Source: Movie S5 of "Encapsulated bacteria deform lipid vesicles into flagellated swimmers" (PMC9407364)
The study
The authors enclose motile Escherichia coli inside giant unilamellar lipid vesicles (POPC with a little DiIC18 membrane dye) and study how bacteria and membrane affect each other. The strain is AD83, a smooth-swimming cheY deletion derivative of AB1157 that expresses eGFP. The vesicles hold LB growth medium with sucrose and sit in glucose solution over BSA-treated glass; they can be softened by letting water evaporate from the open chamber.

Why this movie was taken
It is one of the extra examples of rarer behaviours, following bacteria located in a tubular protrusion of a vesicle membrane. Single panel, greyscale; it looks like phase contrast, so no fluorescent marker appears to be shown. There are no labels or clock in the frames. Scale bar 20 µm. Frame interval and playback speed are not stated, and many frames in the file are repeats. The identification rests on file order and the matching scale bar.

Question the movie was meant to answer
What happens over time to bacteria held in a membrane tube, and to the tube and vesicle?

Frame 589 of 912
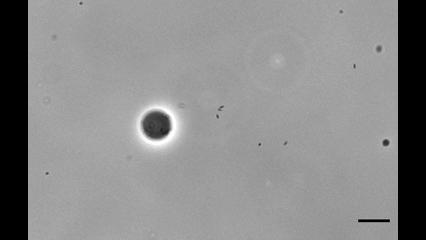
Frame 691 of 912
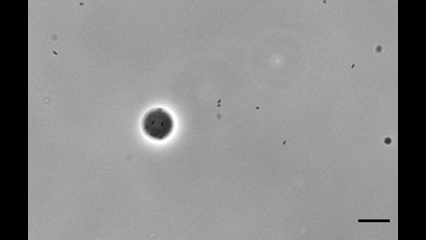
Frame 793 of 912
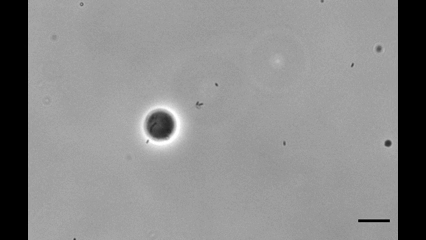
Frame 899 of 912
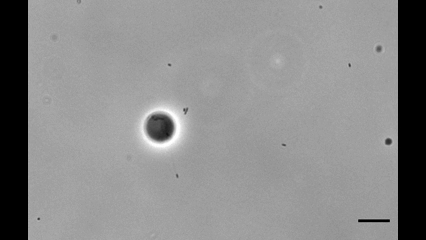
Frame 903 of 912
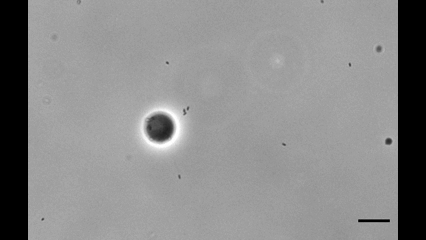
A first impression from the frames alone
Sheathed and loose swimmers turn with different handedness beside the same vesicle. As displayed, three fast loose rods followed across sampled frames (roughly 578-647, 624-691, 717-793) curve clockwise at about 0.7-0.8 µm per frame. The multi-cell file on the first tube also bends clockwise in both sequences. The lone second puller veers counterclockwise at about 0.3 µm per frame. A slow, supposedly free rod, followed from 485 to 903, also arcs counterclockwise at about 0.3 µm per frame. Free E. coli near glass circle with one handedness, so opposite turns in one field are not explained by the glass alone. Inference: a membrane sheath may alter or reverse the torque balance, with several cells in file behaving differently from one. The slow rod could itself be sheathed or tethered, which would explain its pace and turn. Differences in height, near a different surface, could also explain it. Rod identities are linked across about 20-frame gaps.

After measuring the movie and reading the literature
Free bacteria circle one way; vesicle-towing ones vary
In this clip 8 of 8 tracks of fast loose bacteria curve clockwise on screen while the 1 bacterium pulling a new membrane tube curves the other way; the source paper already reports this contrast with counts (136 of 146 free circular paths clockwise, 65 vesicle paths with no strong preference).

What cannot be tested comes first. Whether a membrane sheath changes a cell's turning needs many single-cell tubes, a known height and a membrane dye. This movie has one lone puller, no height and no dye. Two parts of the first reading also came out against it: the slow rod does not arc steadily counterclockwise, and the multi-cell file does not turn clockwise in both sequences.

I tracked the second sequence at its full rate. Eight of eight tracks of fast loose rods curve clockwise on screen, through 47 to 129 degrees, at about 0.7-0.8 µm per file frame; they come from five to eight different cells, since four enter at one place. The one lone puller swings counterclockwise from heading 101 to 33 degrees at about 0.3 µm per file frame, with its tube visible behind it.

The slow rod is one continuous object. It bends slightly clockwise, then turns about 100 degrees counterclockwise mostly within frames 631-733, then bends back. A scan at all angles finds no tether on it (z -1.8 to -3.0, like the fast rods), while the same scan finds the puller's tube at z -7.2 once it is clear of the halo. A close sheath without a tube would escape this test. The file of several cells trends weakly and noisily in the first sequence and folds back towards the vesicle in the second. The sequences are accelerated 10-fold and 2-fold, so their speeds per frame are not comparable.

In Movie S1 both marked vesicles turn counterclockwise, and Fig. 2A shows a two-cell vesicle doing so. Movies S2 and S4 have no free swimmers.

The source paper states the contrast with larger numbers: of 65 vesicle paths 34% were clockwise, 42% counterclockwise, 20% straight and 5% reversing, against 10 counterclockwise among 146 circular paths of free bacteria near glass. It attributes the free cells' bias to the no-slip wall and says this does not carry over to vesicles because their geometry is complex and variable. Published simulations agree on the free-cell rule.

The best reading is therefore ordinary: free rods show near-wall circling, and the lone puller is one draw from a mix without strong preference. Given the paper's rate, one counterclockwise rod among nine free ones would be expected about half the time. A bare slow cell is my preferred guess for the slow rod, not a demonstration. Nothing here establishes a rule beyond the paper.

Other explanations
1. The sheath systematically reverses turning of single cells, about 0.04. Needs many single-cell tubes at known height: cannot be run (n = 1). The paper's near-even vesicle split, pooled over cell number, speaks against a uniform reversal, though it does not separate single-cell tubes.
2. One cell turns CCW, several in file turn CW, about 0.03. Against: the sequence 2 file retracts, the sequence 1 trend is weak, and Fig. 2A shows a two-cell vesicle going CCW.
3. Slow rod is a bare, slow cell, perhaps at another height, about 0.7. For: no straight tether line at any angle, best z -1.8 to -3.0 at scattered angles, like fast rods at -2.3 to -3.4, while the puller's late window gives -7.2. One CCW or more among 9 free rods is expected with probability 0.47 at the paper's rate, though its path is not circular. Height untested.
4. Slow rod is sheathed or carries a membrane remnant, about 0.15. For: its speed matches the puller's. Against: no tether seen. A close-fitting sheath without a tube would be invisible; it needs dye, and this movie has none. The paper says outside bacteria do not pull off tubes, but an escaped cell is not excluded.
5. Mis-linking across 20-frame gaps: excluded for puller and slow rod by tracking at full rate.

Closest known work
PMC9407364 (opened, source paper): same contrast between free cells and tube-driven vesicles, with counts; it scores vesicles, not one tube tip. PMC4438609 (opened): simulated E. coli circle CW at no-slip walls and CCW at slip walls; no membrane. PMC13333194 (search abstract only): alga-in-liposome swimmer; no handedness in the opening shown. Left as new: only the two individual tracks (one puller, one slow rod), which establish no new rule.

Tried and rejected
Rod axis versus heading failed its control: about 70 degrees off for fast rods. First tether profile failed its positive control because the puller's tube is oblique to its heading and the halo dominates; replaced by the all-angle scan, which finds the puller's tube in f869-903 (z -7.2) but misses it in f831-865 (z -1.9, inside the halo), so it is sensitive only away from the vesicle and to a line 6-14 px long. Linking free rods in S1 was not pursued. The automatic -120 degree turn for the slow rod has a 4.6 px residual and was replaced by piecewise headings.

